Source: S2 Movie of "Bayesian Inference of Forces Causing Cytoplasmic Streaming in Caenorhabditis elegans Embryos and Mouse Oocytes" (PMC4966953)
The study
The authors measure how the cytoplasm moves inside cells by particle image velocimetry, which tracks image texture from frame to frame. They fit a fluid-dynamics simulation to these measurements to infer the forces acting at the cell cortex.

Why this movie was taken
It is an example of the raw mouse recordings. Oocytes from BDF1 females were collected at the germinal vesicle stage, cultured 12–15 h and filmed at metaphase of meiosis II, at 37°C. No treatment is mentioned. It is a single panel of transmitted-light images (also called phase-contrast in the paper) of the equatorial section, with no fluorescent marker. Oocytes were chosen with the meiotic spindle near this section. For analysis, images were rotated to put the pole near the spindle on the right; the black corners suggest this was done here, but the caption does not say so. Frames are 1 min apart; the printed clock runs from 0 to 140 min. Scale bar 20 µm.

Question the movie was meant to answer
Does material in the cytoplasm move, and if so, in what direction and how fast in different parts of the cell?

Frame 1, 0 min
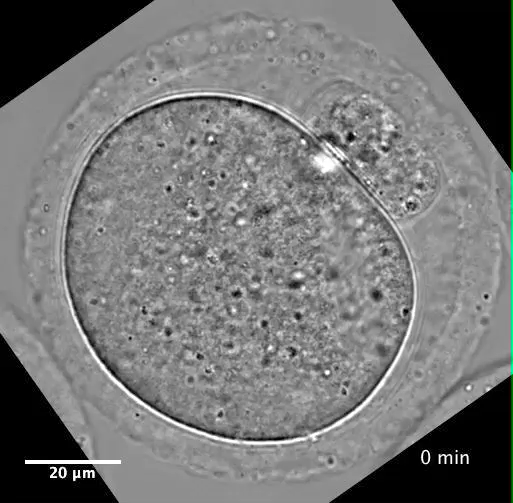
This is a mouse egg held at metaphase of meiosis II, where cytostatic factor normally keeps the anaphase-promoting complex in check until fertilization. The egg, about 70 µm across, sits inside its zona pellucida, and the granular, two-lobed first polar body pressed against it shows that the first meiotic division is complete. Organelles and vesicles fill the cytoplasm and provide the natural texture that can be tracked.

Near the pole facing right, just beyond the polar body, granules thin out into a smoother zone. This is probably where the spindle excludes organelles, although neither chromosomes nor microtubules are labelled. The very bright spot beneath the polar body can't be identified from this image.

In other work on these eggs, Ran-GTP around the chromosomes activates Arp2/3 at the overlying cortex, building an actin cap. Actin flowing away from that cap drags cytoplasm along the cortex, and fluid returns through the middle toward the spindle, helping to hold it off-centre for a small second polar body. The movie tests whether granules follow such a loop, and how fast.

For now the egg has a smooth, rounded outline with no cleavage furrow or second polar body, consistent with arrest. A single frame cannot reveal flow.

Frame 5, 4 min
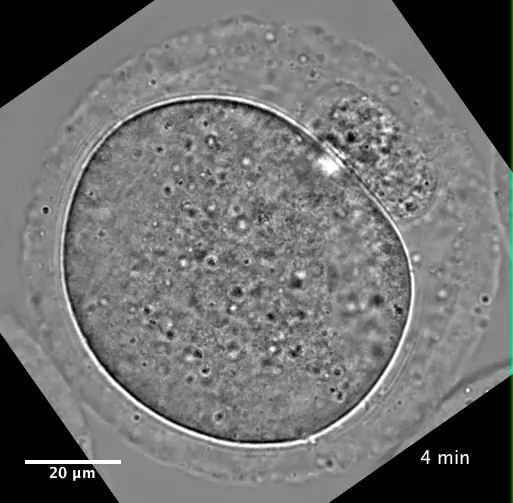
The cytoplasm remains slow and coherent, with no fast streaming over these four minutes. Several granules in the interior can be recognised throughout and move less than about 1 µm, while smaller ones fade in and out, probably by crossing the focal plane. The whole egg also drifts slightly within the zona. Relative to the outline, a few central granules may have edged toward the spindle-side pole, and two near the cortex there lag or move away from it. That is the sense expected of an actin-driven loop, but these shifts are close to drift and frame-to-frame jitter, so the direction is unproven.

The smoother zone stays near the same cortex, so whatever excludes organelles, probably the spindle, is holding its position. The bright spot also stays beneath the polar body, suggesting an attachment to the cortex, perhaps at the old division site. No furrow or second polar body forms, consistent with continued metaphase II arrest.

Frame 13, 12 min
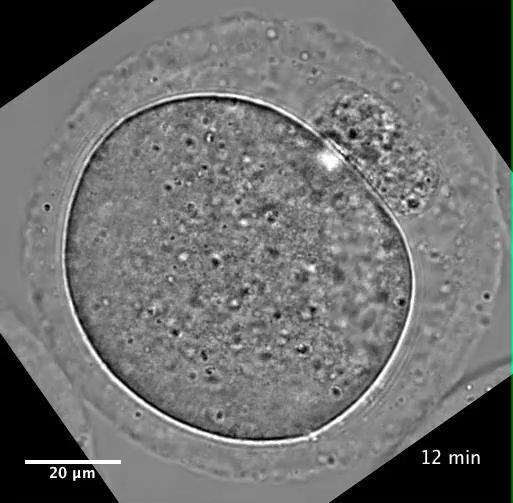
The cytoplasm is now moving measurably toward the pole facing the presumed spindle, most clearly in the egg's interior. A bright granule near that region advances little by little, about 2 µm in eight minutes after allowing for the egg's drift (roughly 0.25 µm/min). Several dark neighbours follow more slowly, and granules farther back barely shift, so the egg is being stirred rather than carried as a whole. This strengthens the tentative inward stream noted at 4 min.

A return path already shows beneath the cortex. On the polar-body flank, a bright granule just behind the bright spot slips about 2 µm away from the pole, and a dark granule under the opposite flank slips back about 1 µm. A dark granule beside the pole slides about 1 µm along the cortex toward the polar body.

A slow, continuous drift shared by neighbouring granules is unlike the fast, independent runs of motor-driven cargo. Opposing streams inside and at the edge fit bulk flow, probably driven by cortical actin.

The smoother zone persists, but its straight inner edge looks like video compression and cannot mark the spindle's boundary. No furrow appears, consistent with continued arrest.

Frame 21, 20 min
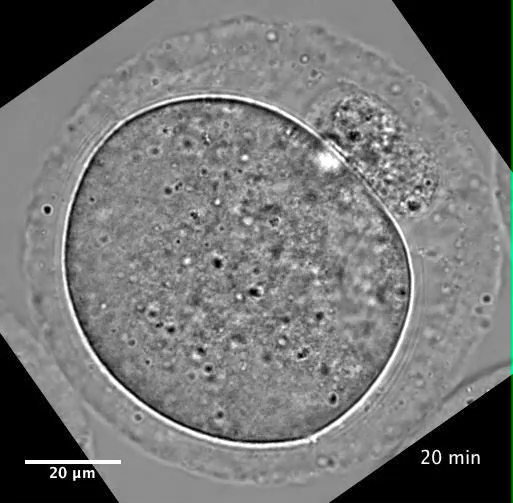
The egg's cytoplasm keeps moving inward through the middle and back along the cortex. After subtracting the egg's shared drift, a dark mid-cell granule advances nearly 2 µm toward the presumed spindle side (about 0.2 µm/min), while central neighbours move 0.5–1 µm the same way. In contrast, a dark granule under the cortex on the flank opposite the polar body slips about 1 µm away from the pole, and the bright granule under the polar-body flank edges back by almost as much. Granules toward the rear hardly move.

Opposing directions in one section fit slow, viscous circulation, probably driven by cortical actin and closing through the interior. The bright granule followed earlier in the interior slows to about 1 µm in eight minutes and fades, perhaps turning out of focus as the stream meets the pole.

The granule beside the pole slides another 2 µm or so along the cortex toward the polar body, now faster than the return farther back. Cortical material next to the pole is therefore being carried toward that flank. No furrow forms, consistent with arrest.

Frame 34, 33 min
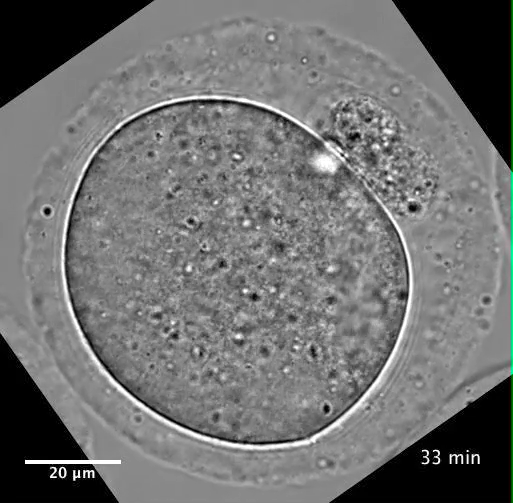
The egg's cytoplasm keeps circulating, with return flow along both flanks. The dark granule under the flank opposite the polar body slides another 2 µm or so along the cortex, away from the spindle-side pole (about 0.15–0.2 µm/min over 13 min). Under the polar-body flank, the bright granule slips back by a similar amount, and its neighbours by about 1 µm.

The forward stream is uneven. A dark cluster between the cell middle and the flank opposite the polar body advances about 2.5 µm. A bright granule comes into focus beside the smoother zone near 26 min, then moves nearly 2 µm poleward in seven minutes. The mid-cell granule followed earlier wavers and ends less than 0.5 µm ahead of where it began, so the central lane has almost stalled for now.

This pattern supports a cortex-driven loop, though the actin probably pulling it is unlabelled. The granule beside the pole has barely moved relative to the cortex, so it may sit where the stream divides and flow stalls, or be tethered there; its earlier slide toward the polar body did not continue. The absence of a furrow still fits metaphase II arrest.

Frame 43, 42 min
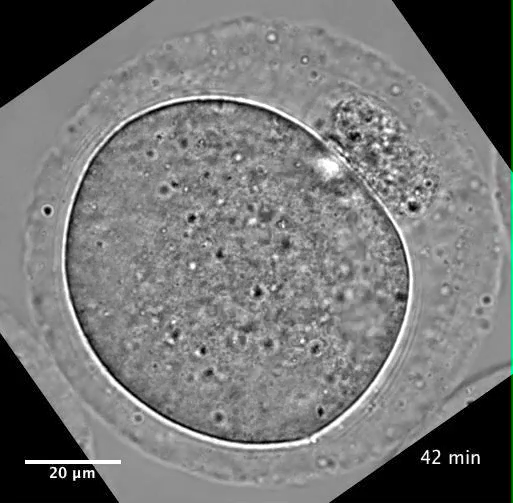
The egg's cytoplasm keeps circulating, but unevenly. Beside the smoother zone, the bright granule seen earlier moves about 2 µm farther poleward by 40 min (roughly 0.3 µm/min), then dims, perhaps tipping out of focus. Nearer the middle, dark granules advance only about 0.5–1 µm in nine minutes, and one shifts almost 2 µm sideways, toward the polar-body flank. The inward stream is therefore neither uniform nor straight; lateral flow, possibly from unequal cortical driving or flow out of this section, could explain the deflection.

The return path opposite the polar body remains steady: its dark granule slides another 1.5 µm or so along the cortex, away from the pole (about 0.17 µm/min). That persistence suggests sustained cortical pulling, probably by actin. On the polar-body flank, the bright granule and a neighbour slip back by a little under 1 µm (about 0.1 µm/min), slower than before, while others there stay put.

The bright spot shifts about 1 µm poleward beneath the polar body, against the expected return, so it may be loosely attached rather than fixed. The granule beside the pole stays put, and no furrow forms.

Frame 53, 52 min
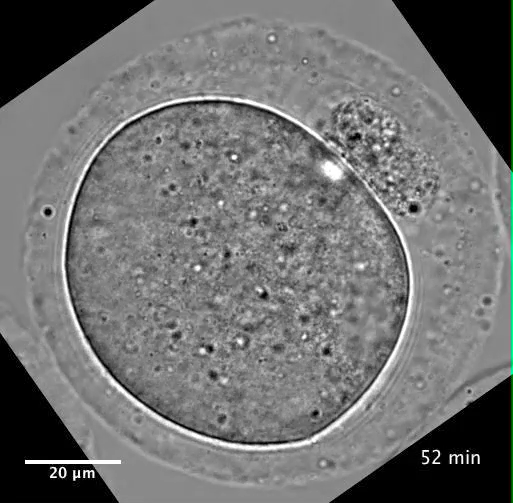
The egg's cytoplasm keeps circulating, with the inward stream strongest as it approaches the spindle-side pole. Mid-cell granules advance only 1–1.5 µm in ten minutes, whereas a dark one nearer the smoother zone, toward the flank opposite the polar body, moves about 2 µm (0.2 µm/min). The bright granule that dimmed at the smoother zone's edge brightens again inside it and from about 47 min travels nearly 2 µm poleward in five minutes. Flow therefore reaches into that zone, perhaps passing above or below the presumed spindle.

Return flow continues on both flanks. The dark granule opposite the polar body slips back just over 1 µm, slightly slower than before, while several granules on the polar-body flank retreat 1–1.5 µm (0.1–0.15 µm/min), a little faster than in the last interval. Persistent opposing flow fits sustained cortical driving, probably by actin, varying locally.

The bright spot holds its place until a late focus change, so its earlier 1 µm shift is weak evidence for loose attachment. No furrow forms, consistent with continued arrest.

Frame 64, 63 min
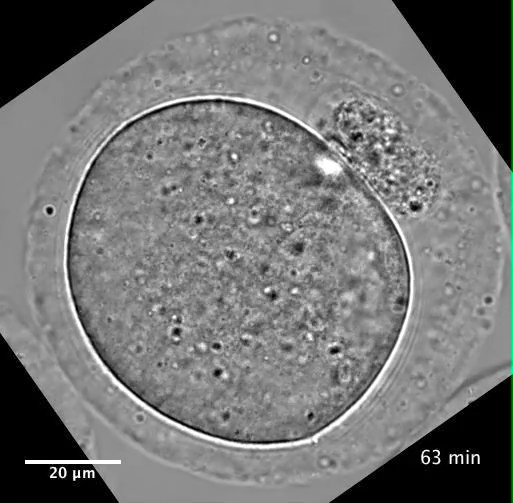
The egg's cytoplasm keeps feeding the stream toward the spindle-side pole, and material now appears to turn sideways before reaching the cortex. After correction for drift, the bright granule in the smoother zone moves poleward until about 58 min, then also veers toward the polar-body flank, covering some 2.5–3 µm in total. Incoming fluid may be dividing there to feed the return path, though out-of-section flow could also bend its track.

Upstream, a dark granule toward the flank opposite the polar body advances about 1.7 µm in 11 min (0.16 µm/min) and one toward the polar-body flank about 1.2 µm. The mid-cell dark granule gains only about 0.5 µm by 62 min; within the next minutes a dark granule lies 2 µm ahead of it, probably a neighbour sharpening as the focus shifts.

Return flow continues: opposite the polar body, the cortical granule retreats another 1–1.5 µm, and granules on the polar-body flank slip back about 1 µm, so the loop persists at a similar pace.

The bright spot slips about 1 µm back along the polar-body flank, the sense expected of return flow, so it is probably not firmly anchored. The granule at the pole hardly moves, as expected near a stall point. No furrow forms.

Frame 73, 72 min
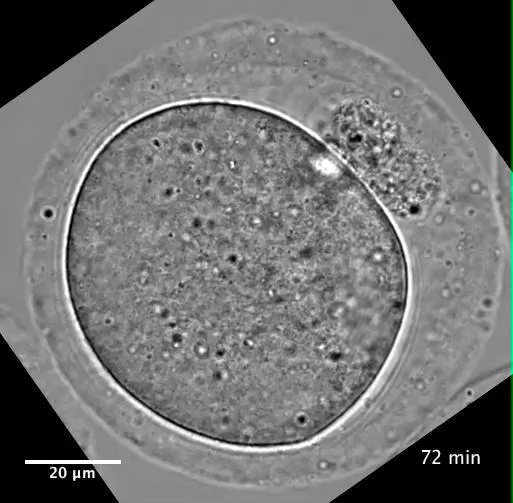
The egg's cytoplasm keeps circulating at much the same pace, about an hour after flow first became measurable, so the drive behind it, probably cortical actin, is persistent. After correction for drift, a dark granule approaching the smoother zone on its polar-body side advances about 1.5 µm toward the spindle-side pole in nine minutes (0.17 µm/min). Others nearer the cell middle gain 0.5–1 µm, and those farther back do not measurably move: the stream still quickens on approach. The cortical granule opposite the polar body slides back another 1.5 µm (0.17 µm/min), and a bright granule on the polar-body flank retreats by as much.

The bright granule in the smoother zone turns into a defocused ring but moves nearly 2 µm, mostly poleward, so its earlier sideways veer did not dominate and is weaker evidence that fluid divides there. The granule at the pole still holds its place, as expected near a stall point. The bright spot slips about 0.6 µm rearward along the cortex, though a late focus change makes this uncertain. No furrow forms, consistent with continued arrest.

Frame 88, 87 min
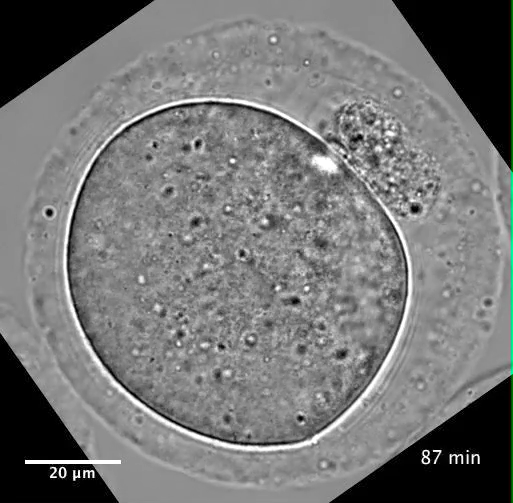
The egg's cytoplasm still streams toward the spindle-side pole. After correction for drift, a diffuse dark granule near the smoother zone moves about 3 µm poleward in 15 min (0.2 µm/min) and veers about 1.5 µm toward the polar-body flank. A dark granule near the egg's axis also advances nearly 3 µm but runs straight, so the deflection is confined to the polar-body side. A mid-cell one gains nearly 2 µm, while granules farther back barely advance.

The bright granule in the smoother zone stops advancing, slides about 1.5 µm toward the polar-body flank by 82 min and fades. This revives the idea that fluid turns aside beneath the pole. The long-stationary granule at the pole blurs and shifts by no more than about 1 µm, so it still behaves like material near a stall point.

Opposite the polar body, the cortical granule nearly stalls (about 0.5 µm), so its earlier steady pace did not last. A feature closer to the pole on that flank still slips back over 1 µm, so the granule may have left the region of strongest pull, probably generated by an actin cap. No furrow forms.

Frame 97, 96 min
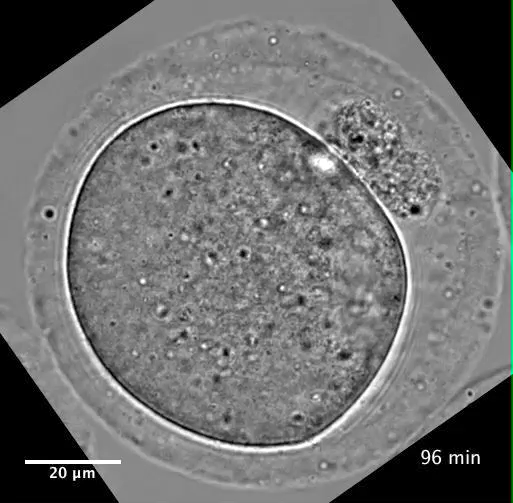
The egg's cytoplasm keeps circulating, with return flow under both flanks. On the polar-body flank, granules slip back about 1 µm in nine minutes (0.1–0.13 µm/min), and one of the dark granules behind them appears to retreat by up to 1 µm. Opposite the polar body, the cortical granule followed throughout manages only about 0.5 µm, near the limit of measurement, but fainter features around it and nearer the pole slip back 0.7–1.2 µm. Its slow pace is therefore not that of the whole flank; it may lie beyond or below the fastest layer, or cortical actin may pull unevenly.

The inward stream is straighter than in the last interval. After correction for drift, a dark granule upstream of the smoother zone advances about 1–1.5 µm (0.11–0.16 µm/min) with little sideways veer, and neighbours gain about 1 µm. Granules at the cell middle and farther back hardly move. The earlier deflection toward the polar-body flank was therefore not a lasting path.

Blurred features in the smoother zone suggest material above or below the section. No furrow forms.

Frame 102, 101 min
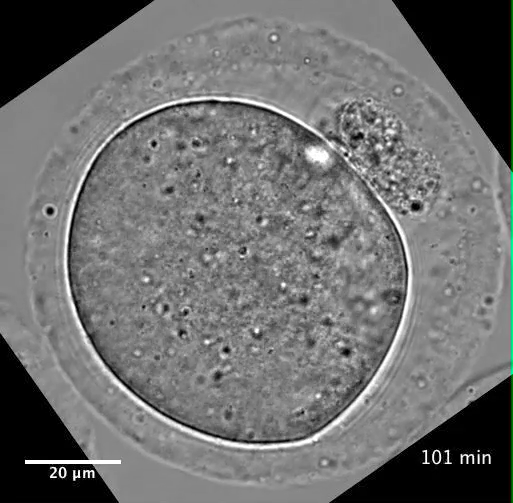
The egg's cytoplasm still feeds toward the spindle-side pole, but over these five minutes measurable flow is mostly confined to the approach to that pole. After correction for drift, the diffuse dark granule at the edge of the smoother zone advances about 1.5 µm (0.3 µm/min). Another dark one nearer the egg's axis gains only about 0.5 µm, and most mid-cell granules stay put. This gradient fits pulling concentrated near the pole, probably by cortical actin, although the interval is short.

The return path is less clear. Opposite the polar body, the cortical granule shows no rearward slip, extending its slowdown. On the polar-body flank, the bright spot barely moves until 100 min, then shifts about 1 µm rearward in the last minute. Several granules change contrast together then, so refocusing may explain that jump.

The granule at the pole sharpens into a ring without clearly moving, as expected near a stall point. No furrow forms, consistent with arrest.

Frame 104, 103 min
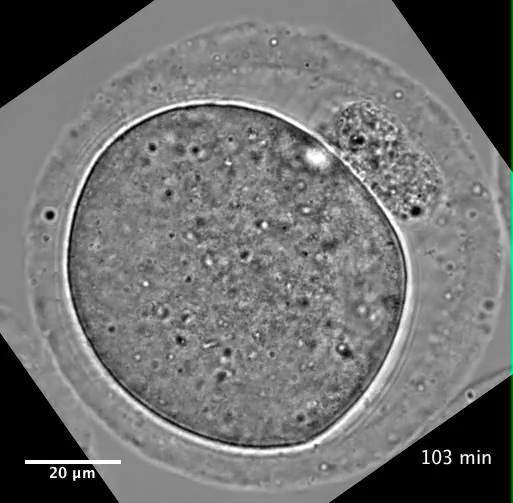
The egg's cytoplasm shows no clear new movement over these two minutes, and little is expected: at the earlier 0.15–0.3 µm/min, a granule would travel only 0.3–0.6 µm. The egg, polar body and zona shift together by nearly 1 µm, so that displacement is not cytoplasmic flow. After subtracting it, the mid-cell granules and the cortical granule opposite the polar body stay within about 0.5 µm of their places. The diffuse dark granule by the smoother zone makes no measurable poleward gain, but two minutes are too few to show that the stream has stopped.

Granules change contrast by 103 min, probably through refocusing, which makes small steps unreliable. The bright spot beneath the polar body does not spring back after its rearward jump and may slip another 0.5 µm along the cortex. This slightly favours real return flow, though the focus shift still clouds it. The smooth outline, without a furrow, still fits metaphase II arrest.

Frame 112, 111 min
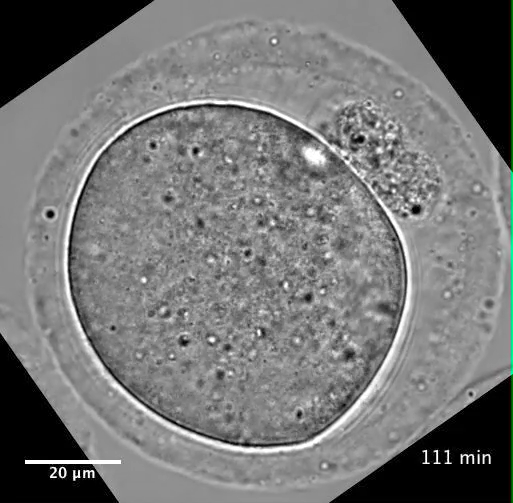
The egg's cytoplasm still streams toward the spindle-side pole, so the apparent pause at 103 min was not a lasting stop. After correction for drift, a dark granule nearing the pole, toward the flank opposite the polar body, advances just under 1 µm in eight minutes (about 0.1 µm/min), edging toward that flank. A dark one nearer the egg's axis moves about 1 µm, partly poleward and partly toward the polar-body flank. These diverging paths are a hint that incoming fluid divides before the pole. Most granules farther back shift less than 1 µm.

The bright spot beneath the polar body slips another 0.5 µm or so rearward, gradually and without springing back. That is compatible with return flow there, probably driven by cortical actin, and makes refocusing less likely as the whole explanation. Opposite the polar body, no rearward slip is clear.

A feature in the smoother zone drifts 1–1.5 µm poleward and toward the flank opposite the polar body, then blurs. No furrow forms, consistent with arrest.

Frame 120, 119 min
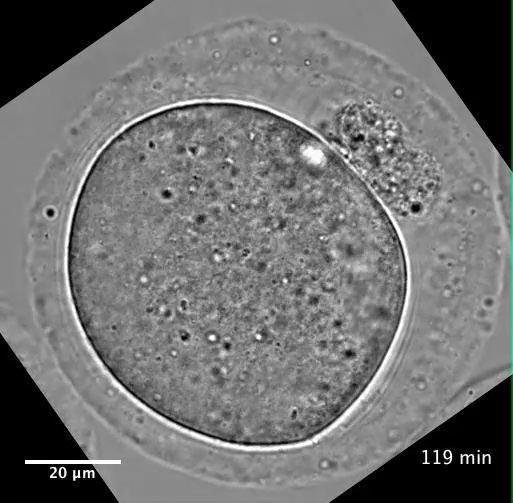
The egg's cytoplasm still moves toward the spindle-side pole, and return flow opposite the polar body has become measurable again. There, a dark granule beneath the cortex slips back about 1 µm in eight minutes (0.13 µm/min), and a bright one closer to the pole by about 1.4 µm. They do so gradually, so the pull on that flank, probably from cortical actin, had weakened or become hard to detect rather than stopped for good.

Upstream of the smoother zone, a dark granule advances about 1 µm and also veers toward that flank, while others nearer the flank shift 0.5–1 µm poleward or toward the cortex. Most mid-cell granules stay within about 0.5 µm of their places, so the stream remains strongest near the pole. A blurred dark feature just inside the pole shifts roughly 1.5 µm rearward and toward the same flank, a hint that fluid turns there, though it is too defocused to rule out movement through the section.

The polar-body side is quieter: granules slip back about 0.5–1 µm, and the bright spot stays where it is. No furrow forms.

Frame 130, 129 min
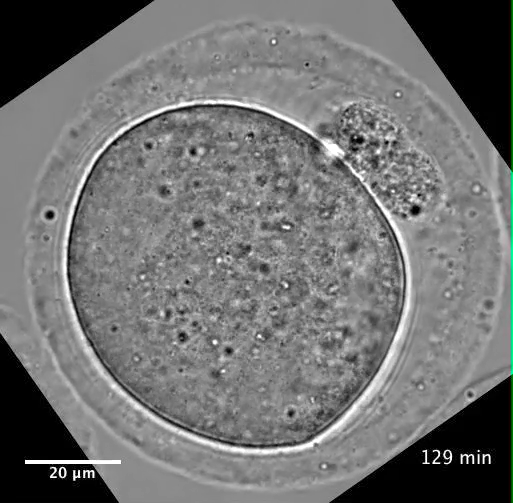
The egg's cytoplasm keeps streaming toward the spindle-side pole at its familiar slow pace. Upstream of the smoother zone, toward the polar-body flank, a granule comes into focus by 122 min and advances nearly 2 µm by 129 min (about 0.25 µm/min). A dark granule nearer the middle gains just under 1 µm, and most farther back shift less. A blurred feature within the smoother zone drifts about 1 µm, largely toward the polar-body flank, perhaps turning aside there. Opposite the polar body, the cortical granule slips rearward only about 0.6 µm, so return flow remains weak.

The bright spot stays nearly still until 127 min, then appears about 4 µm away, flattened against the egg surface, by 129 min. Granules change contrast at the same time, so refocusing probably explains most of this; it may lie at the egg–polar body interface. Its small rearward shifts should therefore no longer count as strong evidence for return flow. No furrow forms.

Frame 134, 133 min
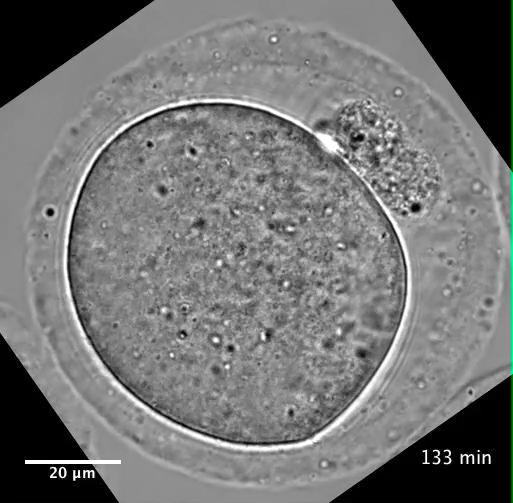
The egg's cytoplasm keeps edging toward the spindle-side pole, but over four minutes only parts of the inward stream move measurably. Between the cell middle and the flank opposite the polar body, a small bright granule advances about 1.5 µm (roughly 0.35 µm/min), although its changing focus makes that rate an upper estimate. Upstream of the smoother zone, another gains only about 0.6 µm, while many mid-cell neighbours stay within 0.5 µm of their places. Such uneven motion fits slow flow probably driven by cortical actin, sampled at slightly different depths.

The return path gives little evidence: the cortical granule opposite the polar body does not slip, and the one beside the pole stays put. New granules sharpen, including a dark one under the cortex near the pole, probably through refocusing rather than arrival by flow. The bright spot shifts about 1 µm rearward, mostly within the first minute, then holds, more like a focus change than steady transport. No furrow forms, consistent with continued arrest.

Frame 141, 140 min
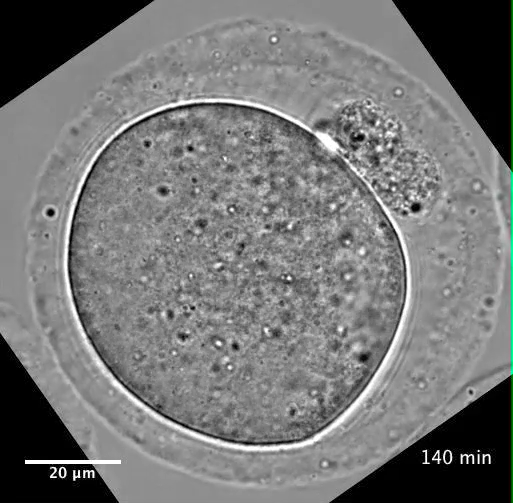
The egg's cytoplasm is still circulating as the recording ends, and return flow shows on the polar-body side. With almost no whole-egg drift, a dark granule under the cortex between the pole and the polar body slides about 2 µm toward the polar body, mostly after 135 min. It is not the granule that long sat at the pole, and a second dark granule appears beside it at 138 min, so refocusing could contribute. Farther back on that flank, granules slip about 0.6–1 µm rearward.

Inward, a dark granule toward the opposite flank gains about 1 µm (0.15 µm/min), and a bright one upstream of the smoother zone shifts just over 1 µm, mainly toward the polar-body flank. The opposite cortical granule stays put. New bright features in the smoother zone probably come into focus rather than arrive.

Across 140 minutes, slow flow toward the presumed spindle persists beside a slower return along both flanks, consistent with cortical actin driving. The spindle-side cortex opposite the polar body has meanwhile flattened inward by about 2 µm. In other eggs, anaphase II reverses the stream (PMC8448345); no reversal or furrow appears here, so metaphase II arrest probably holds throughout.

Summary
The egg stays in metaphase II, as far as its unfurrowed outline shows, while its cytoplasm circulates slowly. In other mouse eggs, Ran-GTP around the chromosomes builds an actin cap through Cdc42 and Arp2/3; actin flowing from that cap drags cytoplasm rearward along the cortex, and fluid returns through the interior, pressing the spindle toward the pole (PMC8448345, PMC3690527). Here actin and spindle are unlabelled, so that cause is inferred. In those eggs the stream reverses at anaphase II (PMC8448345); no lasting reversal occurs here, which fits arrest.

Inward movement and rearward movement under both flanks are measurable by 12 min. A bright granule travels about 11 µm poleward from 26 to 66 min, through the smoother zone, then turns about 2.5 µm toward the polar-body flank by 84 min. On that flank another bright granule slips back about 7.5 µm in the first 36 min. Opposite the polar body, a cortical granule slides rearward at roughly 0.15 µm/min until 33 min and about 0.1 µm/min to 87 min, then slows to near 0.05 µm/min. The inward stream persists to 140 min, although not uniformly. Some apparent shifts of the bright spot beneath the polar body are probably refocusing.

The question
The cytoplasm does move, in a loop. Interior material flows toward the presumed spindle side. Averaged over the whole movie, image correlation gives roughly 0.02 µm/min behind the cell middle, rising to about 0.1 µm/min near that pole; the fastest single granules reach 0.2–0.3 µm/min. A dark granule near the egg's axis advances about 6 µm between 0 and 62 min, and one in its place after a focus change another 6 µm by 111 min.

Material under both flanks moves rearward. On the polar-body flank the return is about 0.2 µm/min in the first half-hour and 0.1 µm/min afterwards; opposite, it slows from 0.15 to 0.05 µm/min along the granule's path. Direction is therefore clear on both sides. Speeds by region are rough, because granules change focus, the egg drifts and slow texture biases averages low. Flow outside this section remains unresolved, as do the forces.

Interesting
The two loops look unequal. The polar-body-side return continues, at about 0.05 µm/min or less, around the rear cortex, where granules creep 2–4 µm over 70–90 min in the same sense; opposite, rearward flow fades within the spindle-side half and the followed granule edges inward. The polar body itself does not turn, so this is not the whole egg rotating. A spindle lying off this section's axis, or uneven cortical driving, could explain it. Confidence is moderate; tracking injected beads in three dimensions, with labelled actin and chromosomes, would test it.

The egg changes shape slowly. The spindle-side cortex opposite the polar body flattens inward by about 2 µm, and the egg's area in the section falls by about 2.5% while the rest of the outline moves less than 0.5 µm. Cortical tension, water loss or a slow tilt could do this. Confidence is good for the flattening and low for its cause; z-stacks and cortical markers would separate them.

The polar body seems to change: a thin outline stands off its granular contents at 0 min, fades over the next half-hour, and the contents look more compact. It could be shrinking or degenerating, although refocusing may account for this. Confidence is low; a membrane dye, a viability dye and z-stacks would tell.

